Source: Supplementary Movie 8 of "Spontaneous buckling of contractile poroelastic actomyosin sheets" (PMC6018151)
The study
The authors mix purified G-actin (5 µM, rabbit skeletal muscle), the cross-linker fascin (280 nM) and preformed myosin II aggregates (16.7 nM) with ATP in thin chambers coated to prevent sticking. The proteins assemble into a thin, free network sheet, with no cells present. They study the mechanics of the sheet and of the fluid inside it.

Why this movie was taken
It is the high-magnification part of the bead experiments, recorded late in the process. Beads 200 nm wide, pre-coated with actin monomers and then BSA to reduce binding to the network, were added as tracers of the fluid. Actin carries Alexa-Fluor 488 and the beads are Fluoresbrite Yellow-Green; both appear in one greyscale epifluorescence view, seen from above. The white circle marks one bead. Single panel, 31 frames; the printed clock runs from 00:00.000 to 03:38.299 (read as min:s), about 7 s per frame on average. Scale bar 100 µm.

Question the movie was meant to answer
How do the actin network and the beads in the fluid move, and how do their movements compare?

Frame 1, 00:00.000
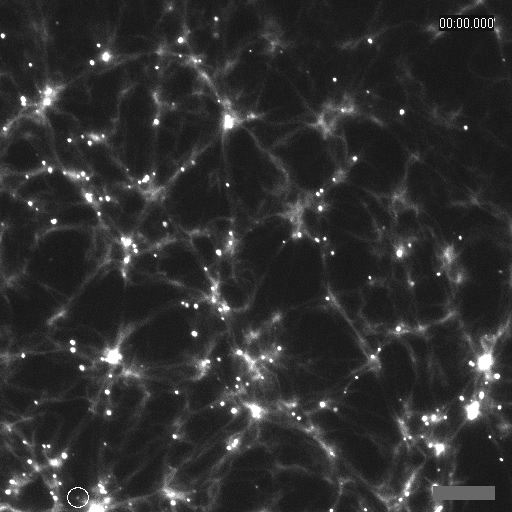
Purified actin has polymerised here, and fascin has cross-linked the filaments into bundles that meet at dense nodes, with fluid-filled pores between them. Myosin II is unlabelled. It is known to use ATP to pull on filaments, and cross-links carry that local force across the network. Contraction should draw the network inward and make it denser, while the fluid either moves with it or escapes through the pores. The beads are there to tell these apart: free beads report the fluid, whereas attached ones report the actin.

The sheet is already in a coarse, late state. Straight bundles radiate from compact nodes and enclose dark pores, many roughly 100 µm across, far wider than a 200 nm bead, so the pores should hinder flow little. The straight bundles suggest tension, and the nodes are probably where myosin has gathered actin, although beads in the same channel may add to their brightness. Some curved, slack-looking strands suggest that load is uneven.

Many beads lie along bundles or at nodes, so some have probably stuck despite the coating, though a view from above cannot separate attachment from overlap. Others, including the faint circled bead, lie in gaps and are better candidates for fluid tracers. A single frame cannot yet show any motion.

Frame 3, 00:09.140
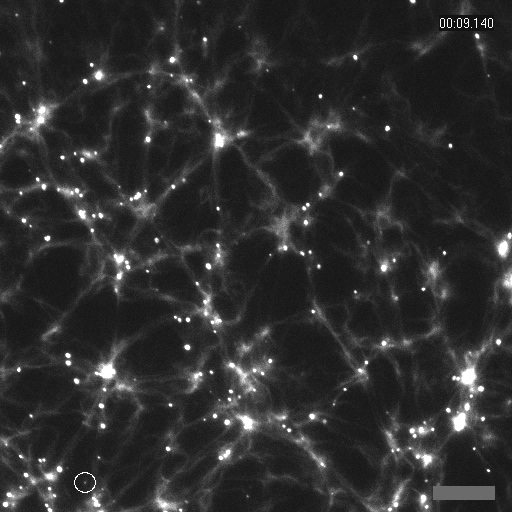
The actin network is contracting while solvent appears to escape through its pores in the opposite direction. In 9 s, nodes and bundles travel roughly 20 to 35 µm toward the lower left, and new dense nodes enter from the right. Material farther up and to the right moves more, so the mesh shortens by about 2.5% crosswise and 1.7% along its travel. The mesh pattern is otherwise kept, as expected if fascin-linked bundles transmit myosin's pull over long distances, probably toward a contraction centre outside the view.

The circled bead moves about 27 µm toward the upper right, while actin beside it goes the other way. A free bead is carried by fluid, so this suggests contraction squeezes solvent outward through the pores. Stage drift could add a shared shift, but could not produce the shrinkage or this relative motion. A second faint bead, in the sparse upper-right mesh, supports this: it rises about 15 µm while an attached bead beside it descends about 27 µm.

A correction: most beads in gaps move with nearby actin, probably held on faint strands, so sitting in a gap does not identify a fluid tracer.

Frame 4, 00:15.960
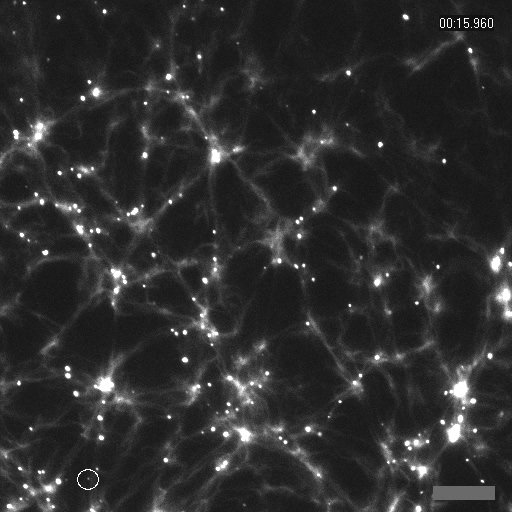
The actin sheet keeps contracting as one connected mesh. Nodes, bundles and attached beads travel about 17 to 28 µm in 6.8 s, mostly toward the lower edge, and the mesh loses roughly 1.5% of its length both along and across that motion. This near-equal shrinkage fits myosin pulling throughout a randomly oriented, fascin-linked network. It is not perfectly even: the two dense nodes at the lower right approach each other by about 5%, suggesting stronger pulling or weaker resistance there.

The circled bead again moves up and to the right, but only about 7 µm, or 1 µm/s against about 3 µm/s before. Nearby actin moves about 18 µm the other way, so the bead still slips past it at roughly 3.5 µm/s, down from about 5. This supports solvent leaving through the pores. The slower slip may reflect local flow around strands or a change in bead height; stage drift cannot change relative motion.

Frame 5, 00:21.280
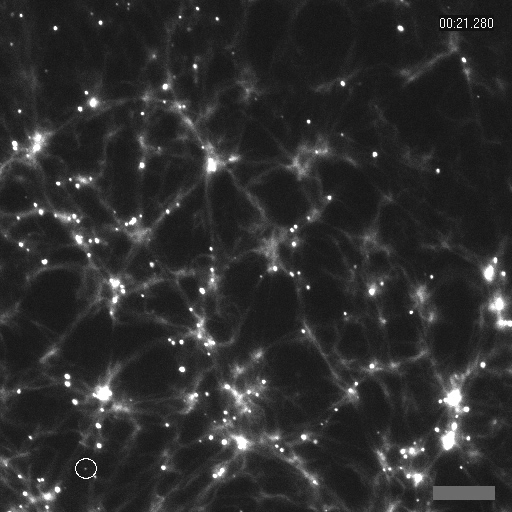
The myosin-driven contraction carries on at a similar overall rate while solvent keeps moving the other way. Nodes, bundles and attached beads travel about 13 to 19 µm in 5.3 s, still down and slightly left. The mesh now shortens by about 1.3% across its travel but only 0.7% along it, so shrinkage is no longer near-equal; material ahead may resist the motion, or more load-bearing bundles may run crosswise. The dense pair at the lower right closes by a further 2 to 4%, so this spot is consistently contracting faster than its surroundings.

The circled bead moves about 17 µm upward, passing a faint neighbouring bead that travels down with the actin. Its slip past nearby actin is back to roughly 5.5 µm/s, although that actin has kept its pace of about 2.5 µm/s. The earlier slowdown therefore does not reflect weaker local contraction. Local flow or bead height may explain it, and Brownian motion could add to it: a free 200 nm bead in water should diffuse about 5 µm along any direction in this time, too little to explain its overall upward motion.

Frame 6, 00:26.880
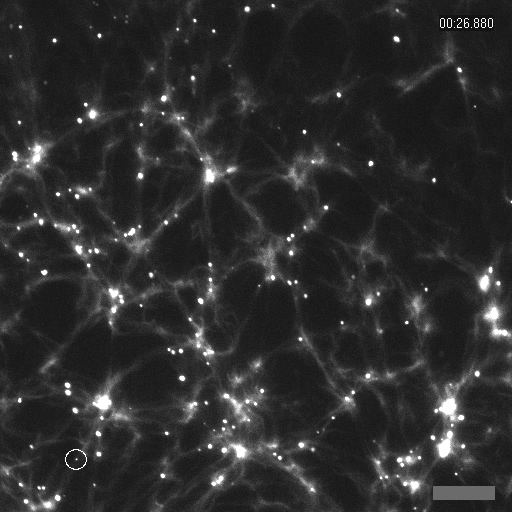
The actin network keeps contracting at nearly the same rate, while the fluid tracer turns sideways as it moves against it. Nodes and attached beads travel about 12 to 20 µm in 5.6 s, and the mesh shortens by roughly 1% along both axes. The dense pair at the lower right closes by a further 3% or so, while the two nodes just above it keep their spacing within error. Compaction is therefore locally uneven, perhaps because myosin or cross-links are unevenly distributed.

The circled bead moves about 22 µm (4 µm/s), now toward the upper left instead of the upper right or straight up. Its faint neighbour instead moves about 14 µm downward with the actin. Relative to that actin, the tracer slips at about 6 µm/s. Its roughly 16 µm sideways step is too large for likely diffusion, so the fluid probably follows a winding path through the pores, perhaps deflected by the dense node and strands ahead.

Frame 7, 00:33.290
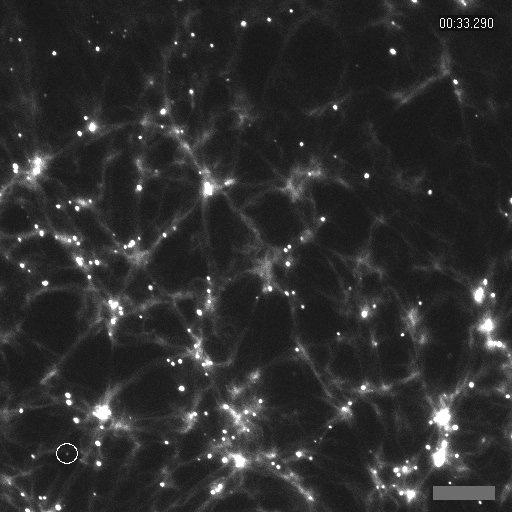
The actomyosin mesh is still contracting, again faster across its travel (about 1.4%) than along it (0.9%), and fluid still seems to leave against it. Nodes and attached beads travel 14 to 21 µm in 6.4 s. The lower-left node moves straight down while actin on the right moves down and leftward, so the pull converges probably below the view, toward its left half. The dense lower-right pair closes by another 2 to 3%, while the two nodes above it again keep their spacing; this persistence suggests lasting local differences in motor activity or stiffness.

The circled bead moves about 17 µm (2.7 µm/s), more leftward than upward, while beads beside it descend with the actin. Its slip is about 4.5 µm/s. In the sparse upper-right mesh the second free bead rises about 18 µm as the strand it has just crossed descends, so outward flow is not confined to one place. A faint, defocused bead-like ring in the large right-hand pore also appears to move about 13 µm rightward, against actin heading down-left. If this is one free bead it is a further sign of outward flow, though defocus places it at another height, possibly outside the sheet.

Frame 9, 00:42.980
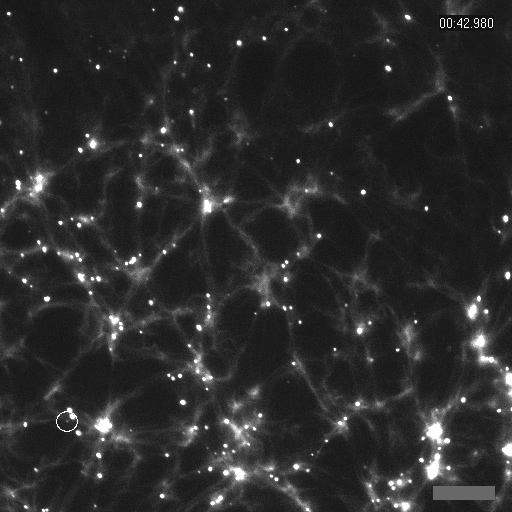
The network keeps contracting at its steady overall pace while the fluid tracer speeds up against it. Over 9.7 s, nodes and attached beads travel about 20 to 30 µm (2 to 3 µm/s), and the mesh shortens by about 2.2% crosswise but only 1.4% along its travel, the same bias as before. New dense nodes enter from the right, drawn in with the mesh. The lower-right pair closes by another 4% or so, perhaps more slowly than before.

The circled bead moves about 52 µm upward, first drifting left and then right, at 5 to 6 µm/s. It comes within about 10 µm of two bright beads that descend with the actin, giving a slip near 8 µm/s, the fastest so far. Since the actin has not sped up, solvent may be flowing faster through a narrower local path, or the bead may have changed height.

The free bead in the sparse upper-right mesh rises about 16 µm over the same time, and the faint defocused ring in the right-hand pore shifts roughly 10 µm upward overall as actin around it descends. Backflow therefore reaches across the view but differs from place to place. The ring's height remains uncertain.

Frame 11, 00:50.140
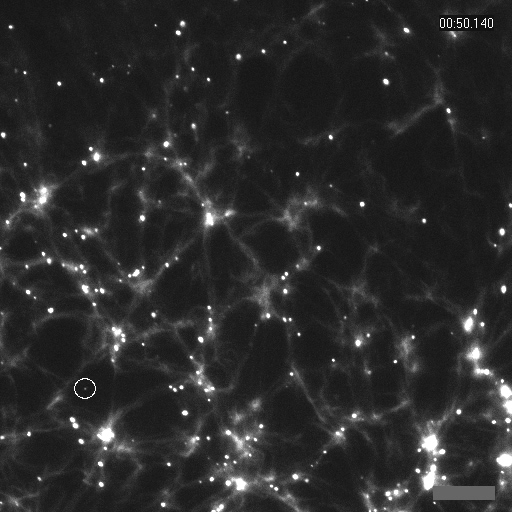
The actomyosin mesh now draws in from both sides as it travels down at about 2 to 3 µm/s. Actin on the left shifts roughly 6 µm rightward and actin on the right about 7 µm leftward. The apparent convergence line therefore lies near mid-field rather than under the left half as I suggested, although sheet or stage drift could shift it. The mesh shortens by nearly 2% across its travel but only about 1% or less along it, so the crosswise bias seen since 00:21 has grown. The lower-right pair closes by another 4% or so, again faster than the mesh around it.

The circled bead moves about 60 µm up and right, at 10 to 11 µm/s beside the strand near the dense lower-left node, then nearer 6 µm/s in the open pore. Solvent probably speeds up through a constriction and slows where the path widens. Its mean slip past actin is about 10 µm/s, the fastest yet.

The faint bead in the right-hand pore sharpens while rising about 24 µm against descending actin, so it is probably a fluid tracer now nearer the sheet's plane. The sharp free bead farther up rises about 29 µm, so solvent runs outward at several places at once.

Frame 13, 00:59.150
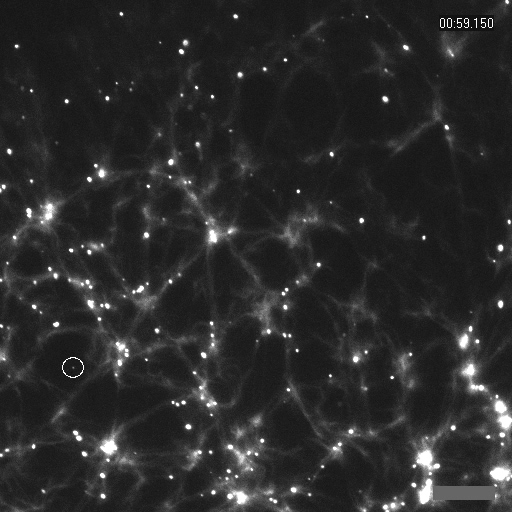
The actomyosin mesh keeps contracting faster from the sides than along its travel. Actin at the left shifts about 10 µm inward and actin at the right about 5 to 10 µm, shortening the mesh by roughly 2.3% across its travel in 9 s, but only about 1% along it. The downward motion stays at 2 to 3.5 µm/s. This second interval of inward motion from both sides supports convergence on a line near mid-field, and the lasting bias may mean that material below resists or that more load-bearing bundles run crosswise.

The circled bead moves about 39 µm up and left, appearing to cross an oblique strand into the next pore. It moves at about 2.7 µm/s near the strand, then nearly 6 µm/s beyond it, with a mean slip near 7 µm/s past actin. Solvent evidently passes between neighbouring pores, above, below or through the strand. The slow crossing weakens my earlier idea that passage near strands is simply faster; local drag and bead height probably matter too.

The bead in the right-hand pore cannot be followed reliably here, but the sharp free bead in the sparse upper-right mesh rises about 34 µm (3.7 µm/s) while attached beads near it descend, so the circled bead is not an isolated case.

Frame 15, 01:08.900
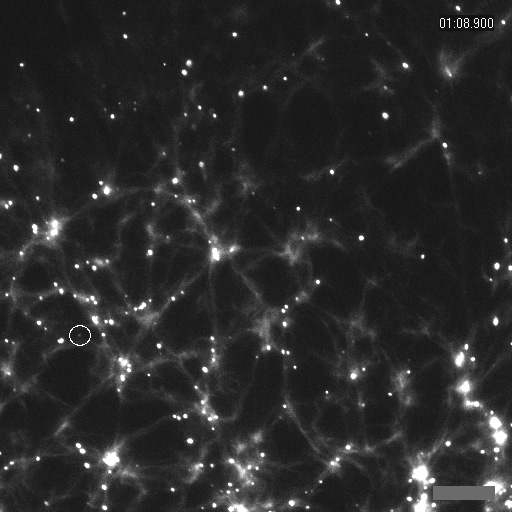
The actomyosin mesh keeps contracting mainly across its travel, and solvent still runs back through it. Nodes and attached beads descend about 20 to 35 µm in 9.8 s, while actin shifts up to 10 µm inward from each side and hardly sideways at mid-field. The mesh shortens by about 2.4% crosswise and 1 to 2% along its travel. A third such interval makes a convergence line near mid-field more likely. The lower-left node moves least, so actin above it gains on it and compaction along the travel is greater on the left.

The circled bead rises about 53 µm, at 5 to 6 µm/s, and appears to pass the arched strand capping its pore as that strand descends. Its slip past nearby actin is about 8 µm/s. It does not slow this time, so strands do not consistently hinder the flow. The bead grows fainter, probably leaving focus, so it may have passed above or below the strand.

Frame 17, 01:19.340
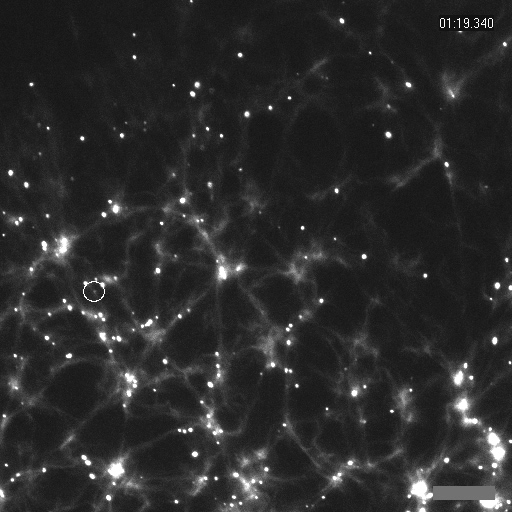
The actomyosin mesh keeps contracting, but its motion now turns down and to the right and it begins to rotate slowly. Nodes and attached beads travel about 20 to 35 µm in 10.4 s (2 to 3.3 µm/s). Actin on the left moves about 15 µm rightward, central actin less, and lower-right actin hardly moves sideways; actin near the top also moves farther rightward than actin near the bottom, a clockwise turn of about half a degree. The mesh shortens by about 2% crosswise and 1.8% along its travel, so the crosswise bias has nearly gone. Shared sheet or stage drift could move the apparent convergence line toward the dense lower-right nodes, but neither shrinkage nor a stage shift makes rotation. Unequal pull or drag on the two sides probably does.

The circled bead rises about 75 µm, first straight up at 8 µm/s, then up and right at about 7 µm/s. It passes a beaded strand coming down and nears the next bead cluster, slipping past nearby actin at almost 10 µm/s. Solvent thus still flows readily between pores. Crossing without a marked slowdown again suggests a passage through a gap, or above or below the strand.

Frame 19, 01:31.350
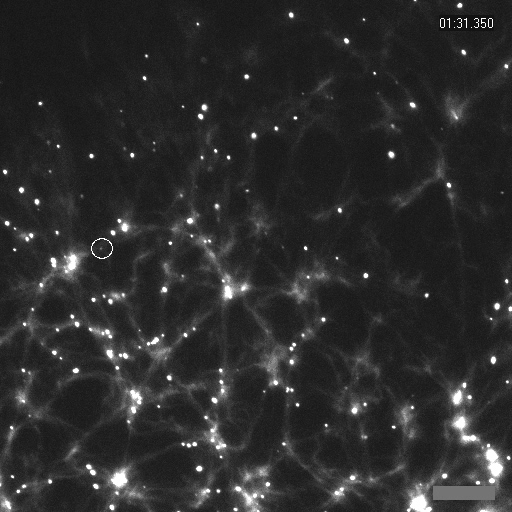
The actomyosin sheet keeps contracting while solvent flows back through a wide pore. Most nodes and attached beads descend 25 to 37 µm in 12 s. Left-hand actin shifts about 14 µm rightward, while actin at the lower right moves 1 to 4 µm leftward. The mesh thus shortens by about 2% both crosswise and along its travel, and the convergence line lies just left of the dense lower-right nodes. The lower-left node descends only about 16 µm, so the node above it closes by 7 to 8%. This local compaction probably means that the lower node meets more resistance or is already close to where the left-hand mesh is converging.

The circled bead leaves the beaded strand behind and rises about 70 µm to the arched strand capping the pore, at a steady 6 µm/s. Its slip is near 8 µm/s. Its rightward drift matches that of nearby actin, so the slip is almost purely opposite the actin's descent. That shared sideways component could be whole-sheet or stage drift rather than winding flow. In the sparse upper-right mesh another sharp free bead rises about 50 µm past a small actin patch that descends, so backflow at several µm/s is not peculiar to one bead.

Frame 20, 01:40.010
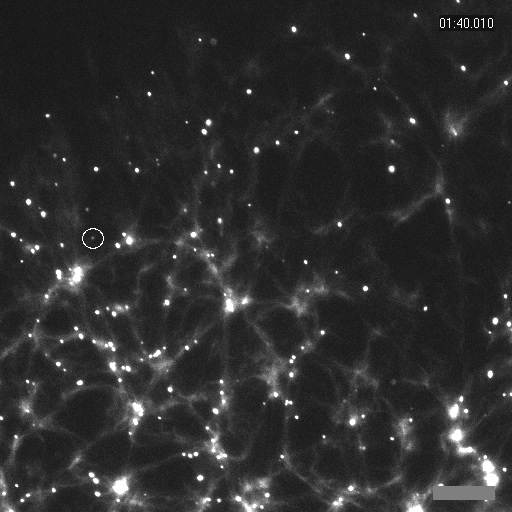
The actomyosin mesh keeps contracting at an unchanged rate, and the fluid tracer crosses the arched strand capping its pore but slows. Most nodes and attached beads descend 18 to 27 µm in 8.7 s. Actin shifts up to 12 µm inward from the left and 4 to 7 µm from the right, shortening the mesh by about 2% crosswise and 1 to 1.5% along its travel. The convergence line is back near mid-field while the strain rate has hardly changed, so its wandering probably reflects shared sheet or stage drift more than a moving contractile centre. The lower-left node again lags, and the one above it closes by another 7%.

The circled bead rises only about 22 µm, up and left, as the strand descends past it, and enters the sparser mesh beyond. Its slip falls from about 8 to 5 µm/s although nearby actin keeps its pace. Drag near the strand, a change in height or slower flow where the mesh opens could explain this. Nearby actin moves rightward, so winding flow rather than shared drift probably carries the bead left.

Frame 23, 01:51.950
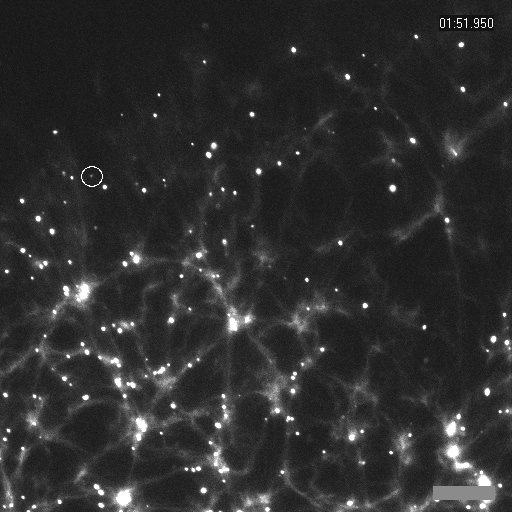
The actomyosin sheet keeps contracting at its usual pace while solvent carries the tracer back faster and faster through the sparser mesh. Most actin-bound beads and nodes descend 25 to 38 µm in 12 s, and the mesh shortens by about 2% crosswise and 1 to 2% along its travel. The lower-left node still lags, and the one above it closes by a further 6%, so the left-hand mesh is still being compacted about three times faster than the sheet as a whole.

The circled bead rises about 100 µm, accelerating from about 6.5 to nearly 10 µm/s, and passes two beads descending with the actin. Its mean slip doubles to nearly 11 µm/s without faster contraction. This weakens my suggestion that flow slows where the mesh opens; drag near the arched strand or bead height better explains the earlier slowdown.

Near the upper edge, a defocused bead rises about 25 µm while an actin-bound bead beside it descends 35 µm. It is probably another fluid tracer, suggesting that backflow extends across the sheet, although its height is uncertain.

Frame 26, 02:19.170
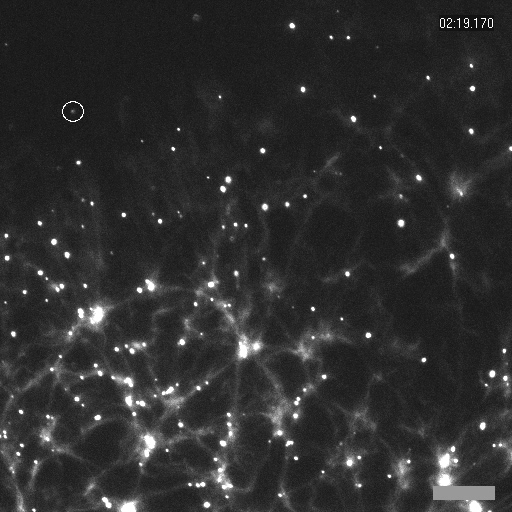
The actomyosin sheet keeps contracting and turns slowly clockwise while the solvent's escape slows. Over 27 s the mesh shortens by about 4 to 5% both crosswise and along its travel, close to its earlier rate. Actin near the upper edge descends 57 to 65 µm and lower nodes only about 14 to 25 µm; right-hand actin descends much farther than left-hand actin, and upper actin shifts farther right than lower actin, a turn of nearly 2°. Unequal pull or drag on the two sides could turn the sheet, whereas stage drift could not. Translation slackens in the last 19 s although shrinkage does not, so shared drift or greater resistance below is likelier than fading motor activity.

The circled bead rises about 110 µm up and left into the region with little visible actin. Its slip past the nearest actin-bound bead falls from about 12 to 10, then averages 4 µm/s. The defocused tracer near the upper edge also slips more slowly, from about 4 to 2 µm/s. Shared drift cannot explain this; solvent probably spreads out and slows as it leaves the dense mesh, though a height change could contribute. Contraction rate alone thus does not set local flow.

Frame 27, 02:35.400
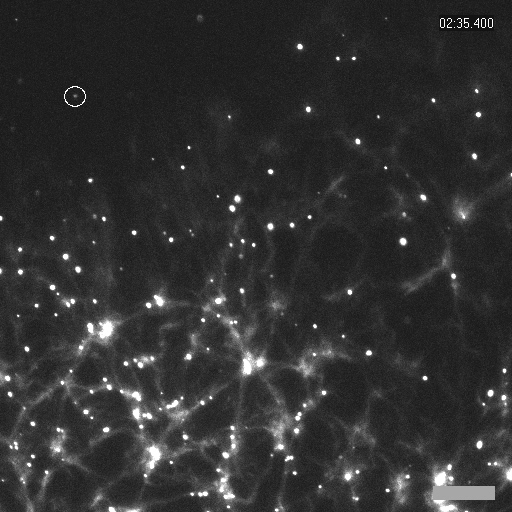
The actomyosin mesh keeps contracting steadily while the fluid at its sparse upper margin comes close to rest. In 16 s, nodes and attached beads descend about 20 to 40 µm, most near the top. The mesh shortens by about 3% crosswise and roughly 2 to 3% along its travel over most of its length, still near 0.2% per second. The pore pattern around the left-hand nodes is kept, so connections hold. Bright beads in the dark upper region descend with the mesh, so actin too sparse to see probably reaches that far.

The circled bead rises only about 25 µm (1.5 µm/s), too far for likely diffusion. Its slip past the nearest attached bead is about 3.4 µm/s, now due more to actin's descent than to the bead's own motion. The defocused tracer near the upper edge hardly moves, keeping a slip near 2 µm/s. This supports outflow spreading and weakening beyond the dense mesh, although bead height could still contribute.

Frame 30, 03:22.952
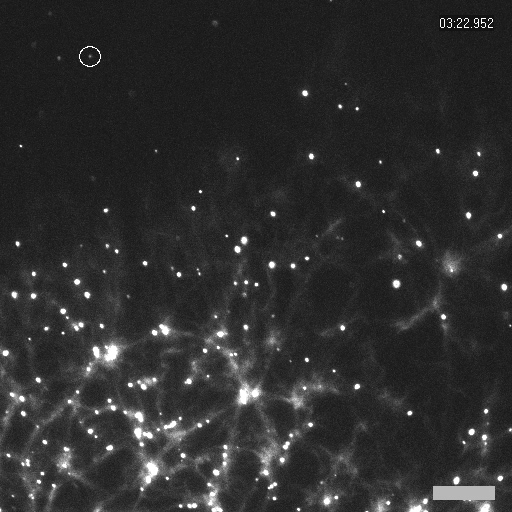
The actomyosin sheet is still contracting at close to its recent rate and still turning clockwise, while solvent keeps creeping outward past it. Over 47.6 s the mesh shortens by about 6.5% crosswise and 7% along its travel, or 0.14 to 0.15% per second against roughly 0.17 just before. That small decline is the most that stiffening of compacted actin or loss of ATP could account for here. The sheet turns by about 3°, so right-hand actin descends about twice as far as left-hand actin. Contraction is uneven: the right-hand node closes on the forked bundle below it by about 20%, whereas the uppermost attached beads shorten their spacing by only some 3 to 4%, about half as much as the dense left-hand mesh, so actin there may contract weakly or be partly pulled along.

The circled bead rises about 64 µm at a steady 1.3 to 1.5 µm/s, so the fluid has not come to rest as I suggested. Its slip past the nearest attached bead averages about 2.4 µm/s, edging up as actin's descent quickens. Stage drift would have changed the bead's pace too, so that quickening probably belongs to the sheet. Other faint beads nearby also rise, one of them faster, supporting collective outflow.

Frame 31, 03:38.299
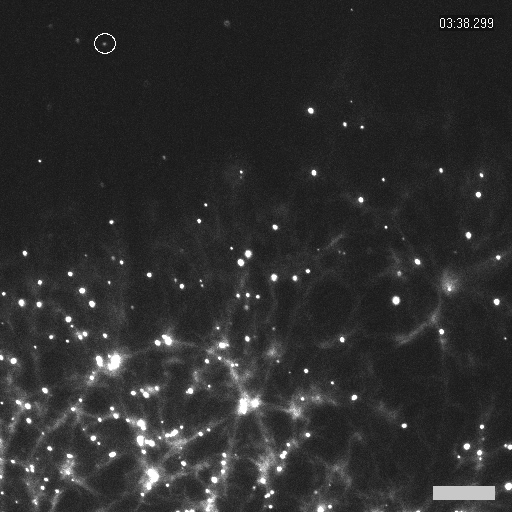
The actomyosin sheet is still contracting and turning clockwise as the movie ends, and fluid beyond its sparse margin still moves outward against it. In 15 s, upper attached beads descend about 26 to 35 µm and lower-left nodes only 11 to 13 µm, while both sides draw inward. The mesh shortens by roughly 2 to 3% along both axes, or 0.13 to 0.2% per second, much as before. The right-hand node closes on the bead-marked strand below it by about 6%. The uppermost attached beads keep their crosswise spacing within error but may close slightly along the travel, so whether actin there contracts by itself stays open.

The circled bead moves about 31 µm up and right, and several faint neighbours do the same, while the defocused bead near the upper edge moves nearly 20 µm rightward without rising. This rightward drift need not be a new turn in the flow: the sheet rotates by about 1° here, and extending its motion out to these beads gives a similar rightward shift of 13 to 19 µm. The margin and the fluid around it probably turn together. Relative to the sheet, the circled bead still slips outward at about 3 µm/s and the defocused one at nearly 2 µm/s.

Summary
Purified actin, bundled by fascin, formed an open mesh that contracted throughout the movie, presumably pulled by unlabelled myosin II using ATP. Fascin-linked bundles transmitted that pull, so nodes and attached beads moved inward together, mostly at about 2–3 µm/s, with most connections preserved. A triangle of three left-hand nodes lost about 45% of its area from 00:00 to 03:38, while 74 features spread over the mesh and followed throughout lost about 55%. Linear shortening was thus about 0.14–0.18% per second depending on place. It eased only mildly, from about 0.21 in the first 27 s to 0.17 at the end, and was faster crosswise than along the travel from about 00:21 to 01:09. From about 01:13 the sheet also turned clockwise by 8–10°.

Solvent moved the other way. The circled bead climbed about 730 µm in total, averaging 2.3 µm/s to 00:27, 4.7 to 01:09 and 6.0 to 01:52, then 2.0 beyond the dense mesh. It crossed several strands and left the visible actin. Late tracers drifted sideways as well, but about as much as the turning sheet, so this is no sign of recirculation. The contraction centre stayed out of view; a companion low-magnification movie shows a whole sheet shrinking toward its middle.

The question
The actin moves inward as a shrinking, slowly turning, connected sheet, while free beads move outward against it. Attached beads follow the actin and do not report fluid. The frames at 00:00, 00:27, 01:09 and 01:52 show this best: the circled bead starts about 650 µm below the upper-left node and ends (03:38) about 510 µm above it. Stage drift cannot produce that relative motion.

The circled bead is not alone. Two other sharp beads in the sparse upper-right mesh rise against descending actin, one from 00:00 to about 01:04 and one from about 01:13 to 02:19, slipping at roughly 5 µm/s, and several defocused beads do the same more slowly. The movie answers clearly that beads and actin move in opposite directions, but only partly how the fluid travels. Bead height is unknown, so fluid may pass through pores, over the sheet or under it.

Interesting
1. The circled bead's slip varied from about 3.5 to 12 µm/s within the mesh while contraction stayed fairly steady, and other tracers slipped at 2–6 µm/s, so local flow is not set by contraction rate alone. Winding paths, drag near strands or bead height could explain this. I am confident of the variation, not its cause. Fast confocal tracking of many beads, with actin in a second channel, would separate these.

2. The lower-right node pair closed by about 16% within 27 s, three to four times faster than the mesh along the same axis. The upper-right node closed on its forked bundle by about 40% from 01:09 to 03:38, and two neighbouring nodes near the centre closed by about 45% over the movie while a pair beside them closed by 25%. Myosin may be locally concentrated, or the links weaker. The unevenness is clear. Labelled myosin and fascin, or lower fascin, would test the cause.

3. Attached beads in the sparse upper-right region shortened their spacing by only about 7% from 01:52 to 03:38, against 16% in the dense left-hand mesh; some of the uppermost pairs hardly changed. Sparse actin may hold less myosin, or be mostly pulled along. I am moderately sure of the difference and unsure of its cause. Laser-cutting the margin free would show whether it contracts alone.

